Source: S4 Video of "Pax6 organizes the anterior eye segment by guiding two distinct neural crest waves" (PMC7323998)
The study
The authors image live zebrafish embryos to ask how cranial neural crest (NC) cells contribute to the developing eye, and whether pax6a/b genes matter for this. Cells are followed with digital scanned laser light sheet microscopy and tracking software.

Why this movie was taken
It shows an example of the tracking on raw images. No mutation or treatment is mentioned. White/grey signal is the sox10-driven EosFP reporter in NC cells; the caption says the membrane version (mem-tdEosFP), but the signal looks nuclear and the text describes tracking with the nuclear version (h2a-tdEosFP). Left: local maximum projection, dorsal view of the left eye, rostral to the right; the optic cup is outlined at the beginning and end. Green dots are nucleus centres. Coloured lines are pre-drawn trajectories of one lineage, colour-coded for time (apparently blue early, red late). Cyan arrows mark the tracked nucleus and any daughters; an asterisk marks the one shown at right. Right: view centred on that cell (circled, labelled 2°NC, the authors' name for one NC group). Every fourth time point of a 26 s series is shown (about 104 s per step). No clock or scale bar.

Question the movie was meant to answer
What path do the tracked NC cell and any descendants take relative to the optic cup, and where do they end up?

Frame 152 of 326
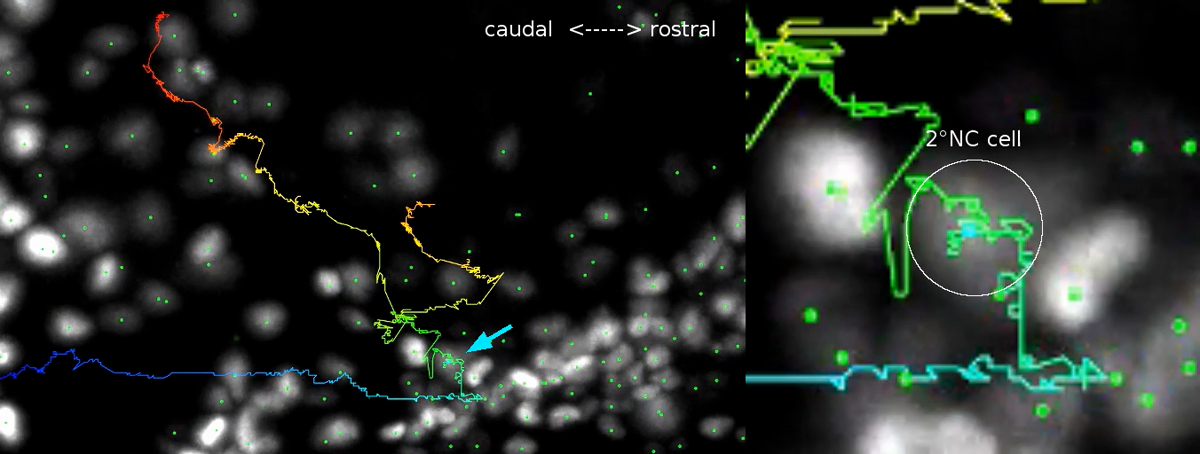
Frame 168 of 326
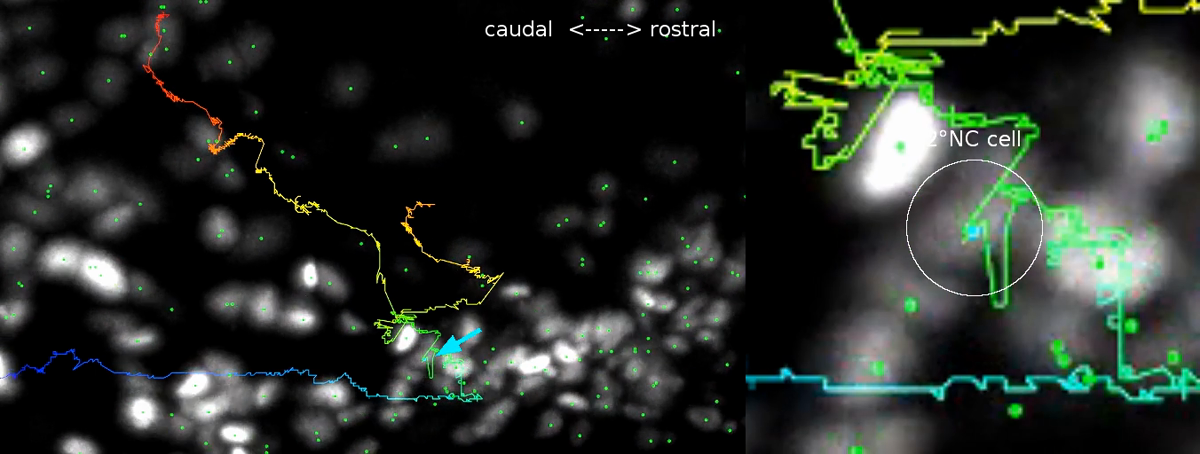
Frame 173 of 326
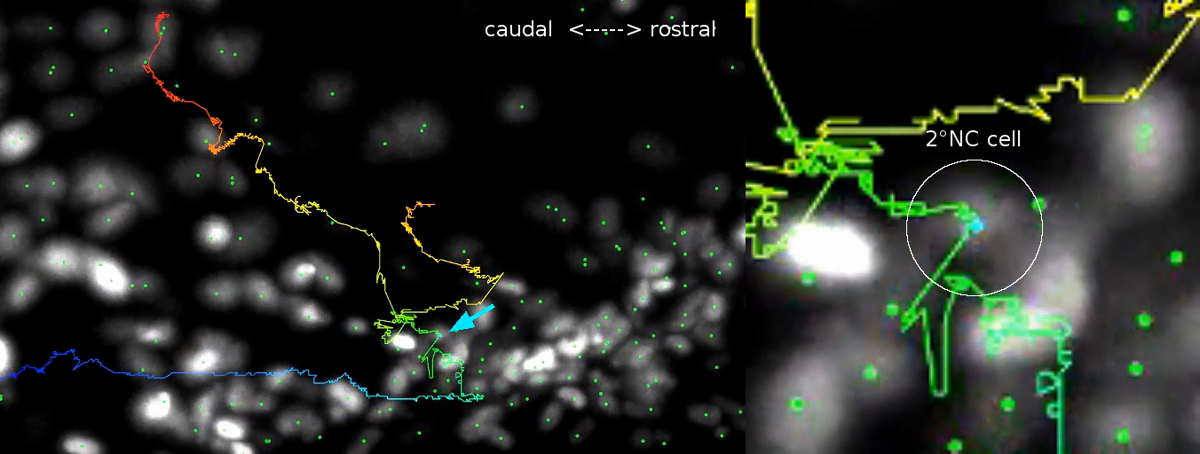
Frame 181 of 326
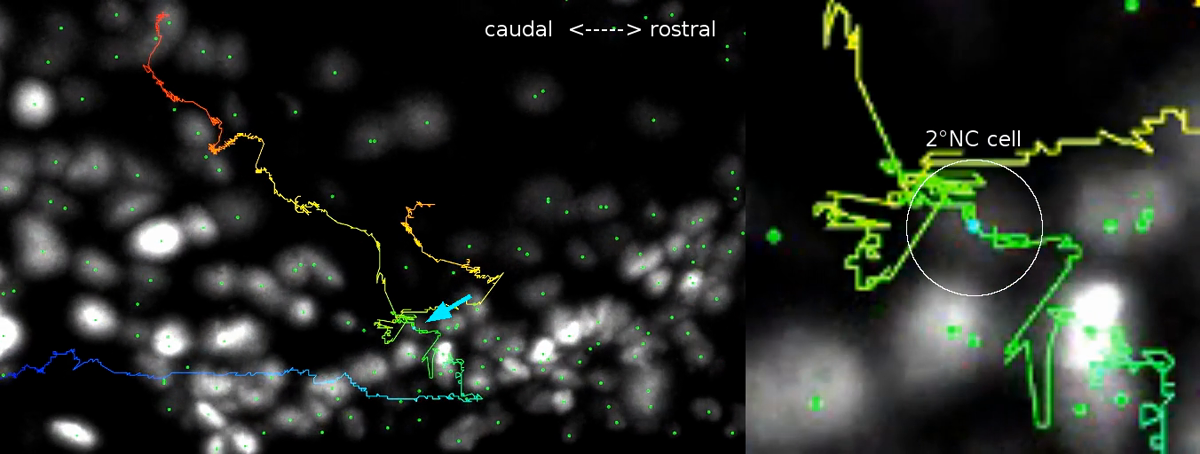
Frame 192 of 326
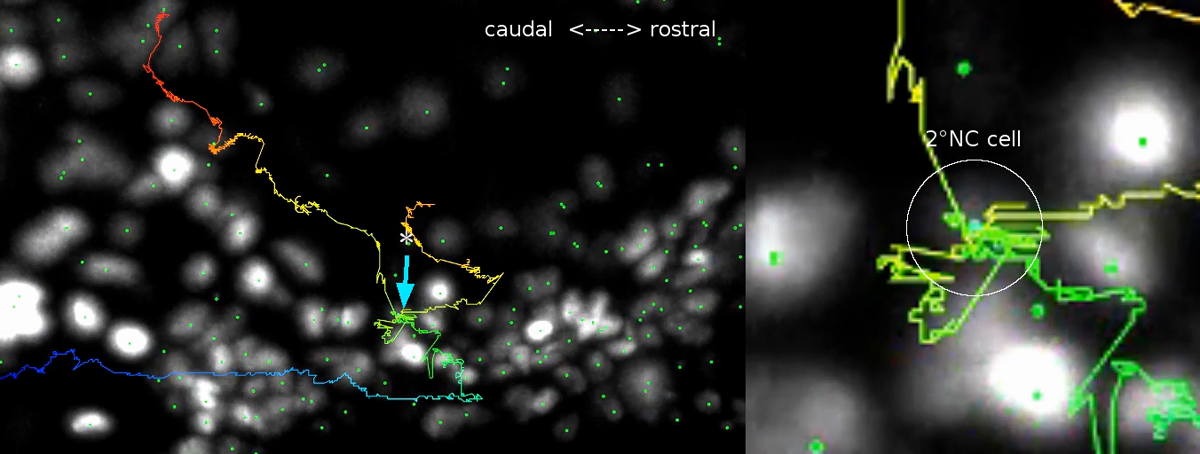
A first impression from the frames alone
Large, very bright crest nuclei build up caudally while the rostral stream looks dimmer and smaller. Seen: at first the brightest, densest nuclei lie in the medial stream and at its rostral end. From about frames 143-175, elongated nuclei gather at the caudal-medial side. By frames 190-254 the brightest and largest nuclei are caudal, and most rostral nuclei are smaller and dimmer. Inference: this could be a later wave of crest, a subset with higher sox10 reporter such as pigment or glial precursors, or cells rising toward the imaged surface as the head changes shape. Saturation and blur could exaggerate nuclear size. The notes treat brightness as depth, cell by cell, and do not explain this regional reversal.

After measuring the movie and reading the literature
Bright crest nuclei appear behind the eye
Large, bright neural crest nuclei come to fill the back of this fish-eye view; where their origin could be followed, nearly all came in at the edge of the picture, most of them already bright, and a wider movie shows crest behind the eye was brighter from early on.

What could not be shown comes first. Most bright caudal nuclei could not be traced to an origin, no fate marker or depth is available, and rostral fading was not established cell by cell.

The pattern itself is real in this one crop. Caudal and rostral nuclei begin with equal integrated reporter signal (ratio 1.01); by frames 205-254 caudal nuclei carry about 2.2 times more. Clipped pixels in the caudal quarter rise from 0.06% at frame 133 to 5.5% at frame 205. Caudal nuclei are also larger, 1.36-fold among unsaturated nuclei. Rostral nuclei dim but do not shrink.

The best reading is that already-bright crest enters the crop. Bright streaks start at the caudal edge from about frame 143, and nuclei are seen crossing the caudal and medial edges. In a dedicated test, 54 bright track fragments were found: 15 began at an edge already bright, 2 at an edge and then rose, 1 inside and rose, 33 inside beside another bright nucleus, and 3 unresolved. So 17 of 18 with a readable origin start at an edge, but 36 of 54 say nothing. A wider linking gate gave 21 of 22, with 31 of 53 silent. The test does detect brightening: 3 of 44 rostral control fragments.

The wide S1 movie agrees that caudal crest starts brighter: at 16.6 hpf, 70% (left) and 45% (right) of caudal nuclei are near display maximum, against 0% and 4% most rostrally. The caudal group then fades, to 6% and 0% at 24.6 hpf. S5 Fig shows the same gradient at 14 hpf. Against a simple standing gradient, the contrast in S1 is gone on the right by 24.6 hpf. S1 could not be matched to S4.

Why rostral nuclei dim is untested. The authors report reporter shut-off by 16 hpf in the first crest group and about 20-22 hpf in eye-entering second-group cells, which is a good candidate. But all regions fade in S1, and rostral tracks in S4 show only weak declines with ranges crossing zero, so bleaching, dilution, depth or cell turnover remain possible. Blur can inflate size. Whether cells migrate in or the eye slides back is also open; the rebuttal describes backward eye movement.

Selective sox10 loss in cranial crest and temporal periocular sox10 at 24 hpf were already published. What is left as new is only the measurement of this contrast, so interest is low.

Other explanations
1. Local rise of reporter in a high-sox10 subset (pigment or glial). AGAINST: 1 interior dim-to-bright start in 54 fragments, and S1 caudal crest fades. Not excluded: 33 fragments start beside bright nuclei and 3 are unresolved; no fate marker. 10%.
2. Depth, blur or optics. FOR: late S1 right-side caudal nuclei are large but dim (164-199 px), so blur inflates size; axial resolution is 6.6 µm against 1.5 µm lateral. AGAINST as sole cause: contrast on both sides early in S1. Likely contributes to size; untestable in a projection. Main cause 15%.
3. Later wave of migration. Entry into the crop is seen; active migration is not separated from backward movement of the eye (authors' rebuttal) or head growth. Rough drift in the caudal strip after frame 150 is mainly lateral (about 90 px) and hardly rostrocaudal. Undecided; this concerns how cells enter, not whether.
4. Bleaching, dilution by division, or display scaling. A uniform change cannot raise one end and lower the other, but can cause the rostral dimming. Open for that half.

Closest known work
Nearest: PMC7323998 (source, opened). Same reporter and stages; differing sox10 shut-off reported and the gradient visible in its images. Left unreported: a measurement of the gradient and its change in one crop.
PMC3349740 (opened by keyword): ectomesenchyme precursors begin to downregulate sox10 from about 15.5 hpf, while sox10-positive non-ectomesenchyme keeps id2a. Same kind of selective loss; differs in arches, in situ, no nuclear size.
PMC7266958 (opened by keyword): periocular sox10 in situ signal mainly temporal at 24 hpf, more even by 32 hpf. Same direction of asymmetry; different method, not cell by cell.
PMC3447937 (opened by keyword): cranial sox10 in h3.3 mutants; background only.

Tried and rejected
Matching S4 to S1 by template correlation: best 0.39-0.41 at inconsistent places, discarded; a first version returned nothing. Mutual-nearest backward tracking: too fragmented; replaced by assignment linking with gap closing and a rostral control, still mostly unresolved. Edge-connected volume: dominated by one merged object. Per-track brightness slopes: 2 and 4 caudal tracks after frame 140, too few. S3 blue channel: clipped, judged by eye.

